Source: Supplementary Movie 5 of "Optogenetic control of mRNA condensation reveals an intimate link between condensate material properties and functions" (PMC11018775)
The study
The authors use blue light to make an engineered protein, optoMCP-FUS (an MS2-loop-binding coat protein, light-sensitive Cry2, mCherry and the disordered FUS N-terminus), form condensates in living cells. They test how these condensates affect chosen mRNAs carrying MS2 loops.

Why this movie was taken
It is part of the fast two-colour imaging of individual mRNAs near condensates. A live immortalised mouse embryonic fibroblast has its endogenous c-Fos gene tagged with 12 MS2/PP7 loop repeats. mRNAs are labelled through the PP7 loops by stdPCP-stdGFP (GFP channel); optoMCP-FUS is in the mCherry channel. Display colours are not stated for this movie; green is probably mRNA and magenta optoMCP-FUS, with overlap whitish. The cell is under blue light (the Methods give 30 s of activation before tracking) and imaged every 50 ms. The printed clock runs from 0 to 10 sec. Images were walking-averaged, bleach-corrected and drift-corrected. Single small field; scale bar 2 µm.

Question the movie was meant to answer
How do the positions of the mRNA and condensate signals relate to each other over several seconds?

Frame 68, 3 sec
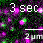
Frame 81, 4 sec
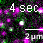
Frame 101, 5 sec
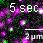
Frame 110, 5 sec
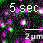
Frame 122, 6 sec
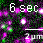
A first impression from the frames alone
GFP and mCherry separate although both should report the same MS2/PP7 loop array. Frames: GFP sits clearly beside optoMCP-FUS at the central condensate (frames 63-76 and again 169-220) and at the slow small mRNA (107-119, 132, 207-213), with a GFP-only outer edge. At other times the same pairs overlap almost fully (81-88, 151, 220 for the small mRNA). Background: MS2 and PP7 loops are parts of one 12-repeat tag, so if MS2 loops are the anchor, the PP7-GFP should lie close to optoMCP-FUS. Inference: for much of the time most of the tag lies outside the dense phase. Perhaps only a few MS2 loops are engaged, the array is stretched, or another part of the mRNP makes the contact. This question about which part of the RNA is held goes beyond 'edge localisation'. A channel shift or lag between channels could add to the offset, but the offset changes over time at one condensate and differs between pairs in the same frame.

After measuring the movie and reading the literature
Red–green offset does not show tag outside
Green mRNA spots do sit beside magenta droplets at times, but an mRNA arriving and then sitting off-centre, together with a probable 0.1–0.15 s delay and a possible small shift between the two colour channels, can account for it, so the movie cannot show which part of the RNA tag is held.

What cannot be tested comes first: bead images, unclipped raw frames and a dual-colour label on one array are not available, so no reading of a 100–250 nm offset here is secure.

In the movie a c-Fos mRNA (green) meets a droplet of optoMCP-FUS (magenta) that was already present. The first reader saw the colours side by side and argued that, because MS2 and PP7 loops share one tag, most of the tag must lie outside the droplet.

The separation is measurable. At the central droplet green is about 275–350 nm away in frames 61–75, within 30 nm in 81–90, and 181–266 nm away after 166. A synthetic test shows the method recovers such offsets despite clipping.

The inference does not follow. Magenta marks the middle of a many-molecule droplet, not the MS2 loops of this RNA, and the two loop types alternate along one array. Green sits outside half-level magenta in 11 of 17 frames while the RNA is arriving, and in 0 of 55 late frames. An off-centre RNA at a brightening droplet fits.

Some results go against me. At three other pairs green lies outside half-level in 21 of 60, 17 of 40 and 11 of 30 frames. A delay correction alone does not remove this. Adding one shared shift, taken from the non-central pairs, brings all five tested pairs to zero frames outside, but that is partly circular. The same shift also flattens the contrast I see between overlap and late edge at the central droplet (121–150 against 154–185 nm).

Channel error is nevertheless likely. In four of four usable pairs green repeats the magenta motion about three frames later (two to three at the central pair), beyond every surrogate, and a test without tracking agrees. A camera timing offset is the likely but unproven cause. All six pairs are displaced downward on average. Yet the early central offset points the other way and survives both corrections, so channel error is not the whole story.

Movie 4, one pair, also shows separation after contact, with detachment. The paper plots changing distance and surface scanning (Fig. 2F–G), shows this event (Supplementary Fig. 3E) and attributes distances to transcript contour length. Edge residence is known in natural granules; which end is held has been tested with separate probes in germ granules.

Verdict: offsets partly confirmed; the proposed meaning is not supported and cannot be tested here. The only leftover is a caution about channel timing in this file.

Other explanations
1) Channel shift and delay alone. For: 6 of 6 pairs displaced downward; delay in 4 of 4 usable pairs; delay plus shared shift leaves 0 frames outside in 5 of 5 pairs. Against: pairs differ in the same frames (central 19 nm, slow 116 nm, 81–100) and the early central offset points the other way, becoming 364–431 nm in 66–75 after shift correction. About 15% as the whole cause. That a channel delay is present in this file: about 85%; that it is instrumental rather than physical is inference.

2) Most of the loop array outside the dense phase, few MS2 loops engaged or array stretched. For: 3 of the 5 pairs tested show GFP outside half-level in part of the frames, and contour length allows it. Against: the central late centroid is outside in 0 of 55 frames; the arriving mRNA need not be bound; correction removes the rest. No test here can distinguish it. About 6%.

3) Contact through another part of the mRNP. Against: β-actin mRNA colocalisation was abolished with optoFUS lacking MBS binding; not tested for c-Fos. About 4%.

4) A neighbouring second mRNA. A separate green smear at upper left in 161–190 is on the wrong side for the late central edge, but crowding at lower left could matter. About 3%.

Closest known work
Nearest: PMC11018775 (source, opened): variable distance, surface scanning and this stable event; it does not discuss which part of the tag is held.
PMC10526803 (opened at passages): single mRNAs mostly at stress-granule and P-body boundaries, moving with the granule; same edge position, natural granules, no MS2 anchor.
PMC11321996 (opened at passages): nanos 3′ UTR inside germ granules, coding region/5′ end at surface; separate probes and channel alignment, which this movie lacks.
PMC6913125 (opened at passages): describes 12×MBS–PBS as an alternating array whose adjacent sites reconstitute split GFP.
PMC11347133 (opened at passages): mRNA dynamics and clusters in stress granules; background.
PMC12234719 (opening only, not read): optogenetic mRNA condensates.
Left as new: no biological result; only the probable channel delay in this movie file, which I did not find mentioned.

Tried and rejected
Constant shift as sole cause: offsets differ between pairs in the same frames and the central one changes direction.
Delay as sole cause: late central offset survives, and slow, left and lower-left stay partly outside.
Clipping as cause of false offsets: synthetic clipped spots are recovered within about 0.2 px.
mCherry gain rise as cause of growth: background noise nearly flat.
Chance as cause of the lag: exceeded all surrogates in 4 of 4 pairs.
Physical lag of mRNA behind droplet: judged unlikely because three pairs show almost no correlation at lag 0, not formally excluded.
Common jitter: mCherry spots show little mutual correlation, up to 0.24.
Slow-mRNA centroid track: discarded for wandering; replaced by a local peak method.
Movie 4 bottom spot for registration: inconclusive.

